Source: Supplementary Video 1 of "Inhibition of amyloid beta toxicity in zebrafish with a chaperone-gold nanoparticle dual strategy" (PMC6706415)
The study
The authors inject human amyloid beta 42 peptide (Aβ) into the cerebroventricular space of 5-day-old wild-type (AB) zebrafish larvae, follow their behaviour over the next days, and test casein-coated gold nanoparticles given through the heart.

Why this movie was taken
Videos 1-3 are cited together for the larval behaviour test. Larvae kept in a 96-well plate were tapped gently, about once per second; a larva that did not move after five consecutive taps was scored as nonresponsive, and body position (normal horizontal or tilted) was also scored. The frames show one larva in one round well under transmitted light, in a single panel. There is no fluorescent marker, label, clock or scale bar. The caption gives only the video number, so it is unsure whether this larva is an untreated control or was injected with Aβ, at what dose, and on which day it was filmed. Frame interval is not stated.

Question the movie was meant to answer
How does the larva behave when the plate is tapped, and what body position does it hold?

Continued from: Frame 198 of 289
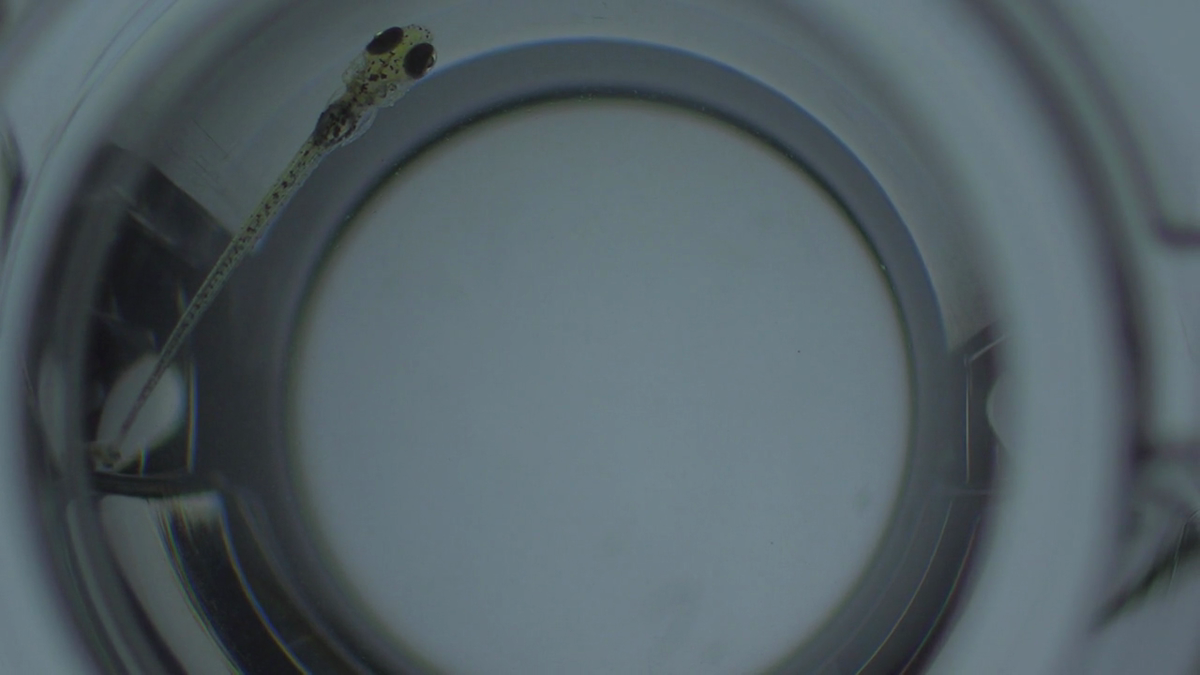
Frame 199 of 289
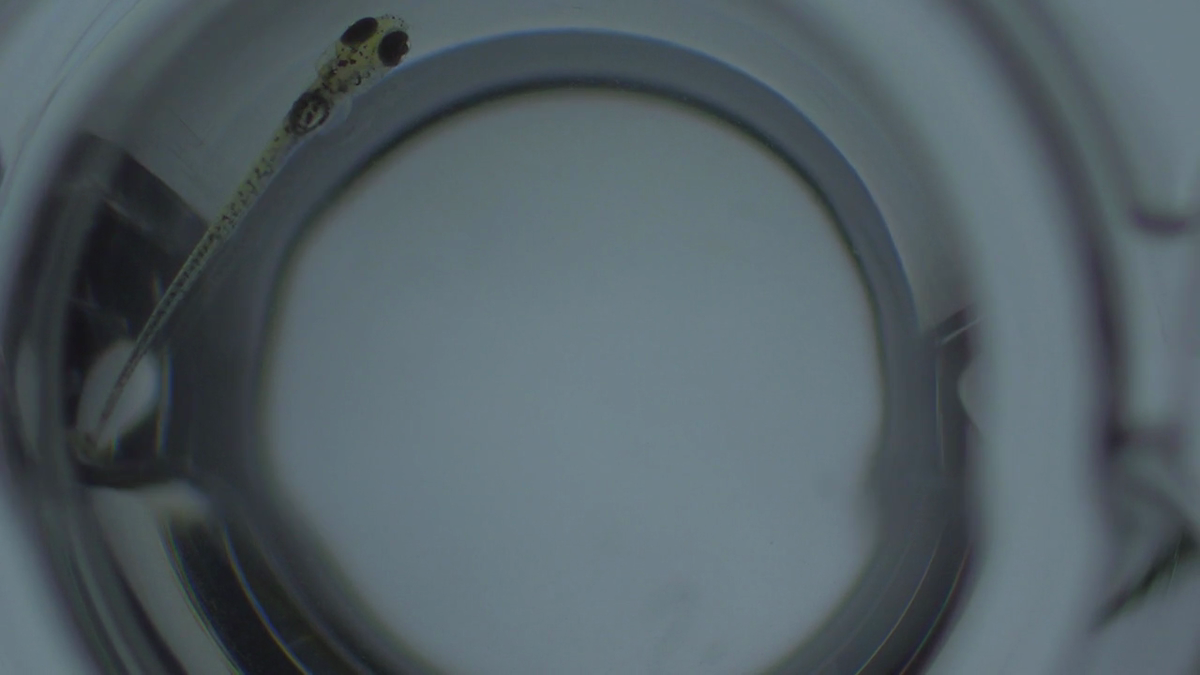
The larva is probably taking a third tap, and at this first moment its body is simply carried along. The well jumps sideways in one frame step, and the eyes, trunk and tail tip all travel with it in nearly the same direction and distance. The trunk stays straight on its heading, so no C-bend or tail stroke is evident.

The jolt should again deflect inner-ear hair cells, but a response may not have had time to show, so this tap cannot yet be counted as unanswered. It comes about 98 frames after the second jolt, which does not fit the regular 29-frame rhythm suggested earlier; tapping is probably irregular, and the frame-rate estimate is weaker.

The rounded, probable swim bladder outline sharpens again, as at the first jolt, and the trunk melanophores look slightly rearranged. A small passive roll or a changed optical path could explain both. With both eyes still in view, no lasting tilt is shown.

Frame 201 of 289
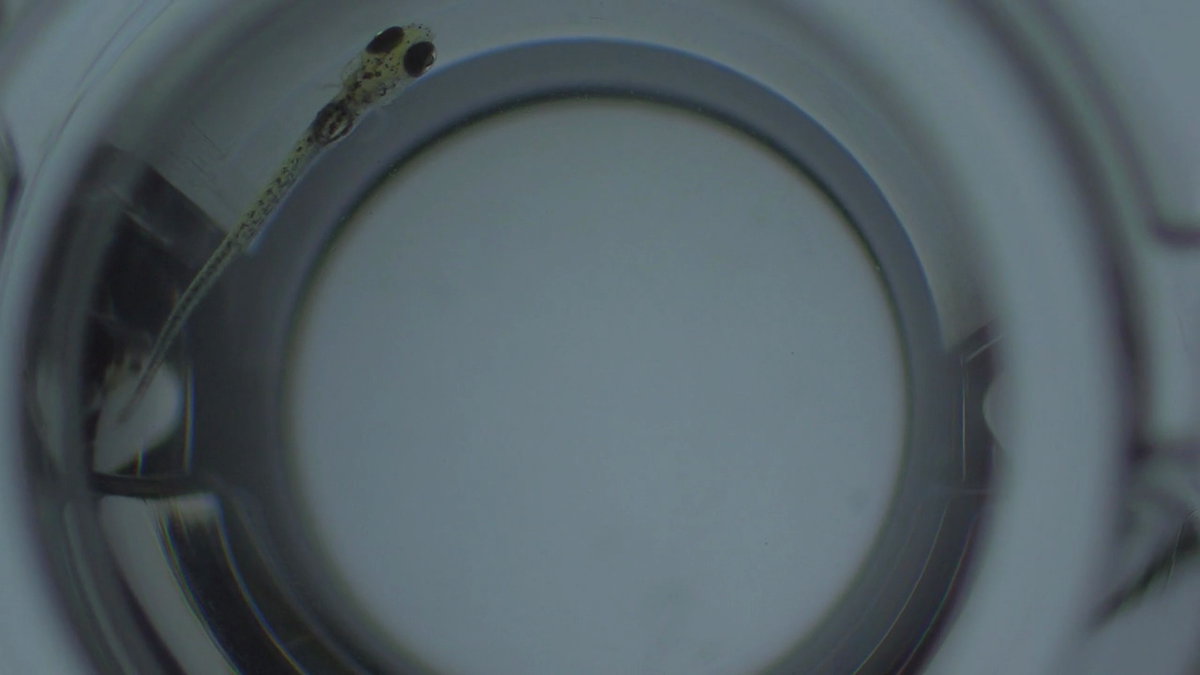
The larva is now beating its pectoral fins after the third probable tap. One fin stands out from the body at frame 200, and at frame 201 the opposite fin can be seen swung outward too. The trunk keeps its heading and makes no C-bend, so the axial muscle has not visibly contracted strongly on one side.

This repeats the fin stroke that followed the first tap, again within two frames, which makes a chance fin beat less likely and a response to the shake more likely. The well is still swinging back, carrying the body with it, so water movement could add to the fin's excursion; the earlier stroke in a nearly still well argues that muscle drives it. A weak startle or a balance correction remain the two main readings.

The head-shaped patch jumps from beside the tail tip to further up the tail and changes direction. It is probably the neighbouring larva turning in response to the same tap, separate from this animal's tail. The focal larva's tail tip looks fainter and shorter, which probably comes from the moving water surface, although a small flick cannot be excluded. Both eyes stay in view and remain converged, so no lasting roll is evident.

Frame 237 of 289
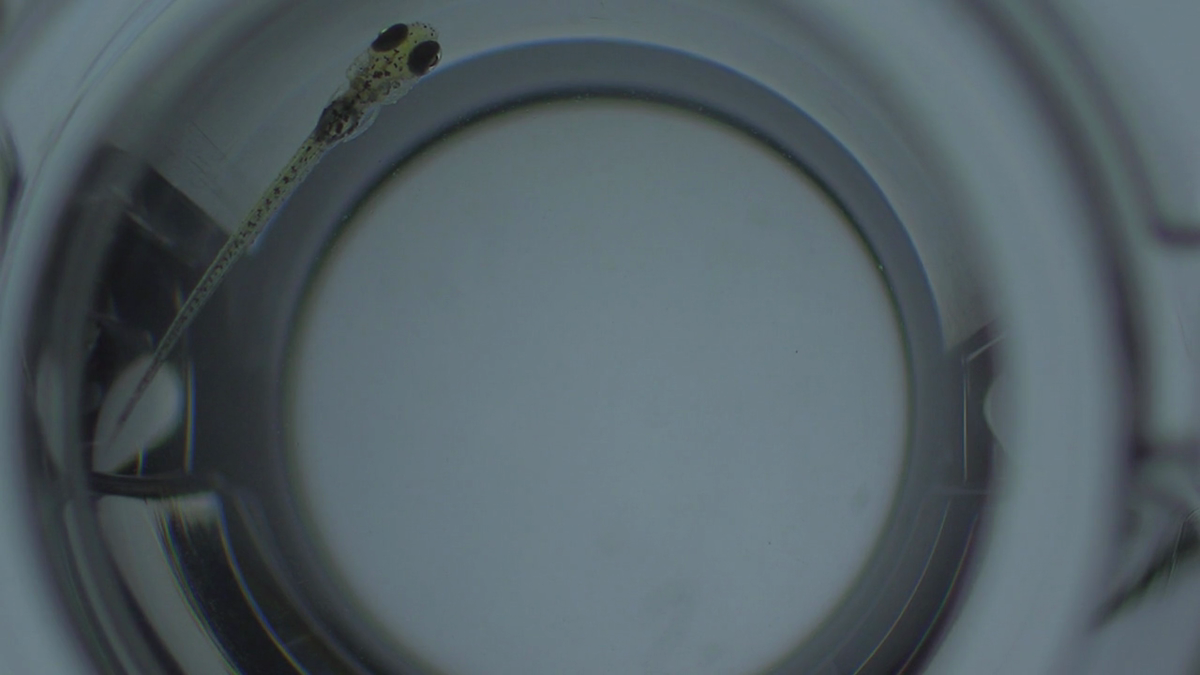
The larva completes its fin response to the third probable tap and comes back to rest. One pectoral fin is still extended at frame 202, and both are folded by frame 203. The body advances by a little under 1% of its length as the fins close, then creeps forward by about as much again over the following frames with the trunk straight on the old heading. No C-bend or swim bout follows.

Two of three probable taps have now been followed by a fin stroke, and they are the two that moved the well furthest. This fits a working but weak or high-threshold response, in which stronger shaking reaches the fins and weaker shaking does not, although three taps are too few to establish it. Hair cells, hindbrain or spinal fin motor neurons and fin muscle must be at least partly working; the large axial startle is what is missing.

The neighbouring larva's head has left its place beside the tail, and this larva's tail tip shows whole again. The eyes slowly relax part of their convergence. The swim bladder outline fades as after the first jolt and both eyes stay in view, so any roll was brief and horizontal posture persists.

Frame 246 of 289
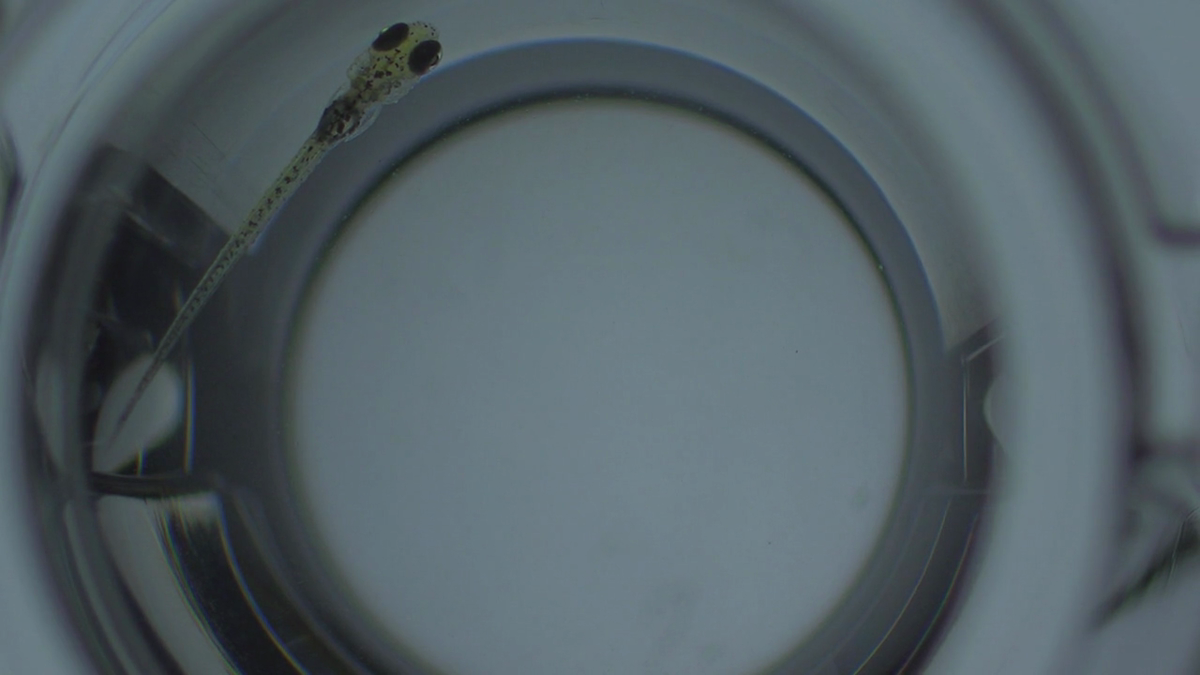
The larva stays at rest and upright: its head, straight trunk and tail keep nearly the same place and heading at every sampled moment, so axial muscle drives no visible swim bout or delayed startle. The well does not jolt either, so this quiet adds no new tap.

The translucent margin beside the trunk, just behind the head, is the folded pectoral fin, the same structure that swung outward after the first and third taps. It now holds its outline, so the fins have stopped after one stroke and have not gone on to the rhythmic, alternating beats that other larvae use in slow swimming [PMC3281131]. Both eyes remain visible from above, so horizontal posture continues with no visible correction, perhaps helped by contact with the well. The interval is too short to separate normal rest from reduced motor drive.

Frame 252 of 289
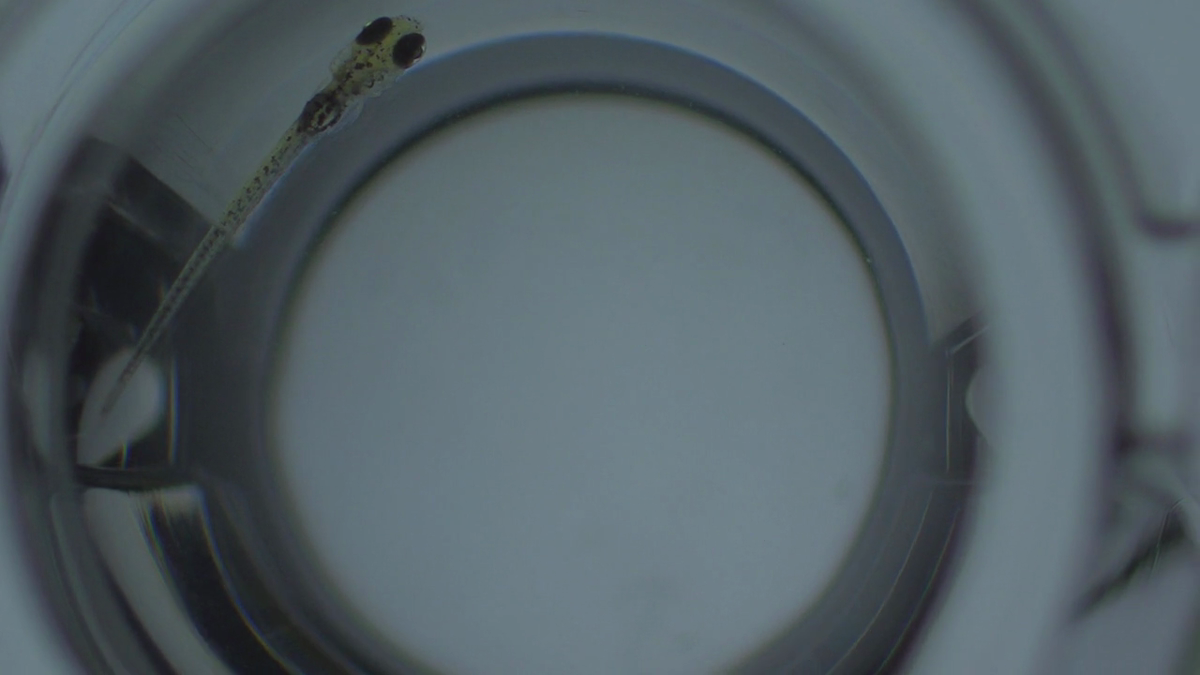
The larva is probably taking a fourth tap, without a visible response so far. The tap seems to arrive during frame 247, when only part of the well has been displaced and the rim looks bent; by 248 the whole well has moved and then partly swings back. The eyes and straight trunk are carried with it, the pectoral fins stay folded, and no C-bend or swim stroke shows over the next three frames.

A second jolt comes at frame 252, moving larva and well in the same direction. It could be a fifth tap or the same disturbance continuing; four or five frames is much shorter than the earlier gaps. The ear may therefore be receiving paired stimuli, but a response to this second jolt may not have had time to appear.

Both jolts are gentler than the taps that drew fin strokes, so absence of a stroke fits a threshold as well as fatigue or habituation. The probable swim bladder outline sharpens again as at earlier jolts, while both eyes stay in view, which fits a small passive roll or changed viewing angle and no lasting loss of horizontal posture.

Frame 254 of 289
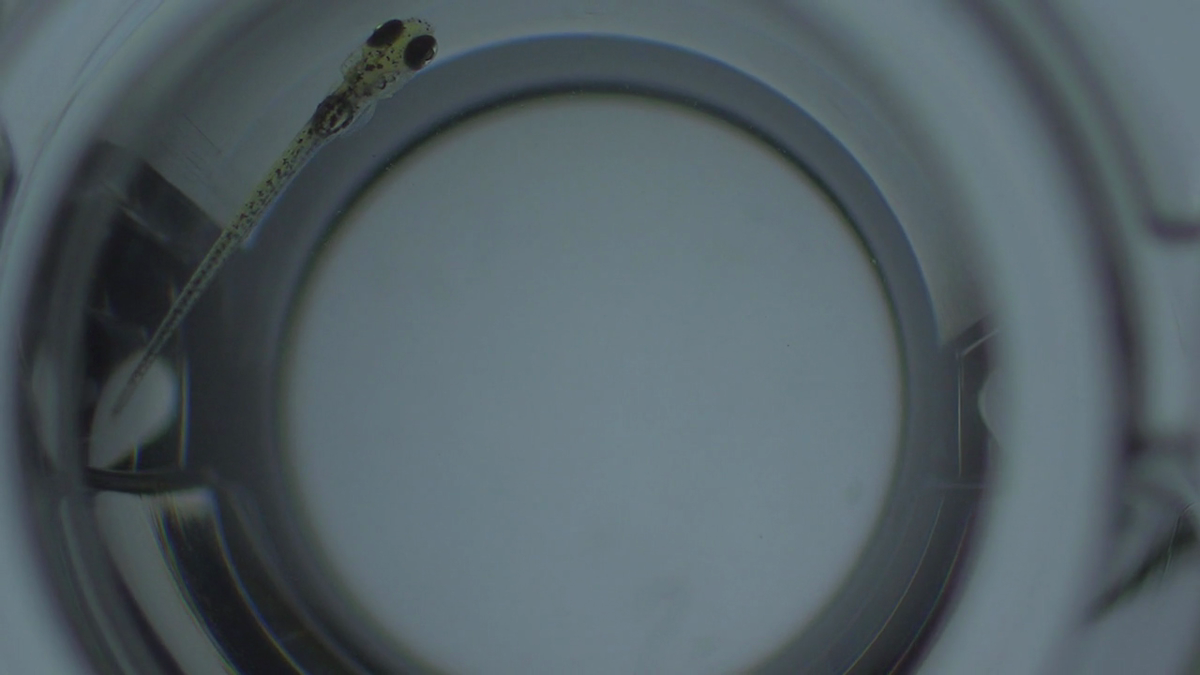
The larva is still being carried by the disturbance that began with the fourth probable tap, and it shows no startle or fin stroke in the two frames after the larger jolt. It barely moves in the first frame. In the second, the eyes, the pigmented swim bladder region and the tail all shift back with the well wall by nearly the same distance. The trunk stays straight on its heading and the pectoral fins lie folded, so neither axial nor fin muscle has produced a visible stroke.

This renewed movement is probably the plate rocking back. That makes one prolonged disturbance at least as likely as a separate fifth tap. Inner-ear hair cells may be receiving repeated acceleration; fin strokes had already begun by this time after the first and third taps, so an answer of that kind is becoming unlikely, though a slower startle could still follow.

The probable swim bladder outline is clear within its pigment and both eyes stay in view, so the larva shows no lasting roll while it is shaken.

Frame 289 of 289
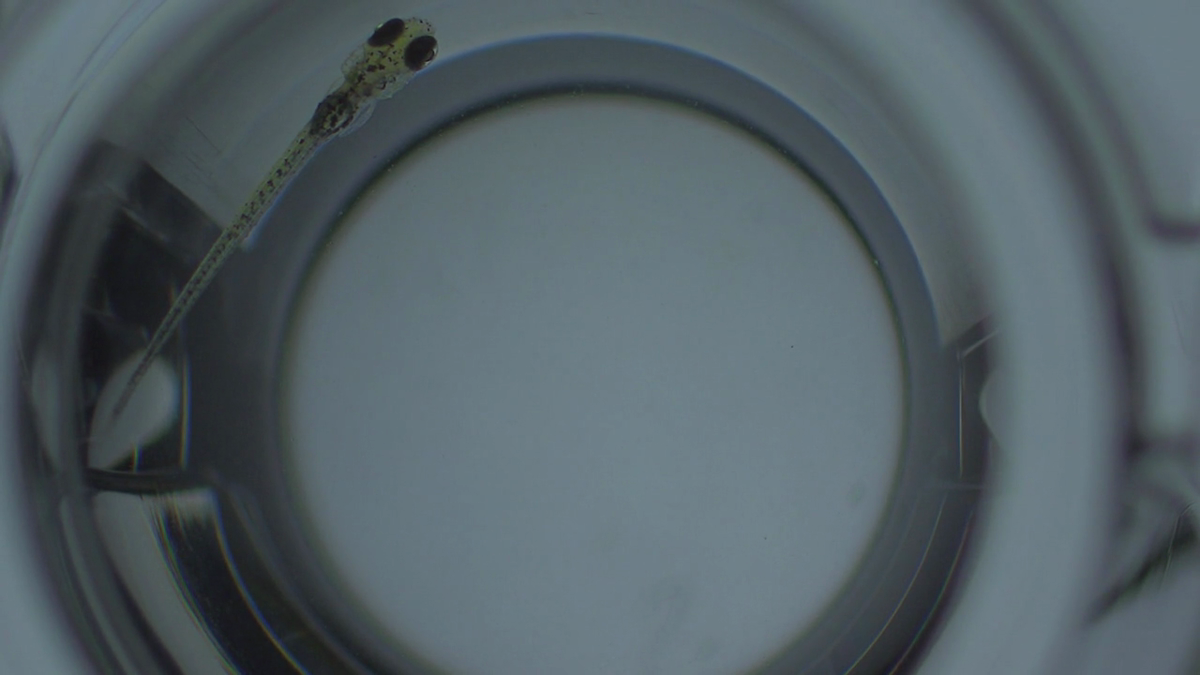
The larva ends the movie at rest and upright, having made no visible escape or fin stroke after the fourth disturbance. Its head, straight trunk and tail keep their place and heading through the last 35 frames while the well lies still, so a slower startle or displacing swim bout very probably did not follow. A brief bend between frames remains possible.

Over the whole record, the larva beat its pectoral fins after the first and third taps, the two strongest, and did nothing visible after the second and fourth. It is therefore weakly responsive and not silent: if a fin stroke counts as movement, it does not meet the criterion of five unanswered taps. Its probable swim bladder outline fades again and both eyes stay in view, so it keeps the normal horizontal position, perhaps with help from the well.

This combination argues against gross loss of balance and against a complete block from ear to muscle. A high startle threshold, weak taps, or impaired drive to the axial muscle could each leave fin strokes without a C-bend. Aβ toxicity in the brain could produce such a partial response, but the movie does not establish this larva's treatment.

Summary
A zebrafish larva senses a tap with hair cells, mainly in the inner ear. In other work, these drive Mauthner and related hindbrain neurons, whose spinal output produces a C-bend and then swimming. Slower startles to weaker stimuli typically begin with both pectoral fins swinging outward, while fins stay folded in the fastest startles [PMC3281131]. Separate vestibular circuits, with fin and trunk control and swim bladder buoyancy, keep the back up.

This larva rested back-up near the well margin through frames 1-71, fins folded. The well jolted at frames 72, about 101, 199 and 247-248, with another jolt at 252 that may be a fifth tap or the same disturbance. Both pectoral fins beat once after the first jolt (frames 74-75, folded by 76) and once after the third (frames 200-202, folded by 203), each time with a tiny forward movement of about 1% of body length. No fin stroke followed the gentler jolts, and no C-bend, large turn or sustained swim was visible at any time. The eyes also moved, with a rapid turn at frame 86 and a convergence of about 24 degrees at frames 193-195. So ear, brain and muscle are at least partly connected, and the large axial startle is what is missing. Frame interval is unknown, so response times in seconds and the one-per-second rhythm remain unconfirmed.

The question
The larva does not escape when tapped, but it is not silent. It answers the two strongest of four probable taps (frames 72 and 199) with a single pectoral fin stroke and shows nothing at about 101 or 247-254. If fin movement counts, it does not meet the criterion of five consecutive unanswered taps; an observer watching only the trunk might score it differently. A bend lasting less than a frame could be missed.

It holds the normal horizontal position: both eyes flank the head from above at frames 1, 73, 178, 237 and 289, with no lasting roll. Contact with the well could help. Treatment is unknown, so the movie cannot link this behaviour to Aβ or show rescue. In another behaviour video of the paper (Video 3), also of unstated treatment here, a larva reverses its heading within about three frames of a jolt, which is how much larger a response can be.

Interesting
1. The larva gives a fin stroke without a C-bend after the strongest taps. This may be a weak long-latency startle with poor axial drive, or a vestibular balance correction; confidence is moderate that it is active, low on which. High-speed video with taps of calibrated strength would separate them, and Mauthner and fin motor neuron calcium imaging with direct spinal stimulation would locate any weakness.

2. A second larva's head, probably in the next well, turns away within two to three frames of the same two taps (gone by frames 75 and 203). The taps may therefore have been strong enough to startle a neighbour while this larva gave only a fin stroke; confidence is moderate to low, since that animal also moved on its own at frames 66-69. Filming both wells together with known treatments would test whether the difference is real.

3. The eyes move and converge while the body rests. Eye motor circuits therefore seem more active than axial swimming circuits, although in other larvae saccades also occur in stationary animals [PMC7618497]; confidence is high for the movement and low for its meaning. Tracking eyes and tail together in control and Aβ-injected larvae would show whether trunk movement is selectively reduced.

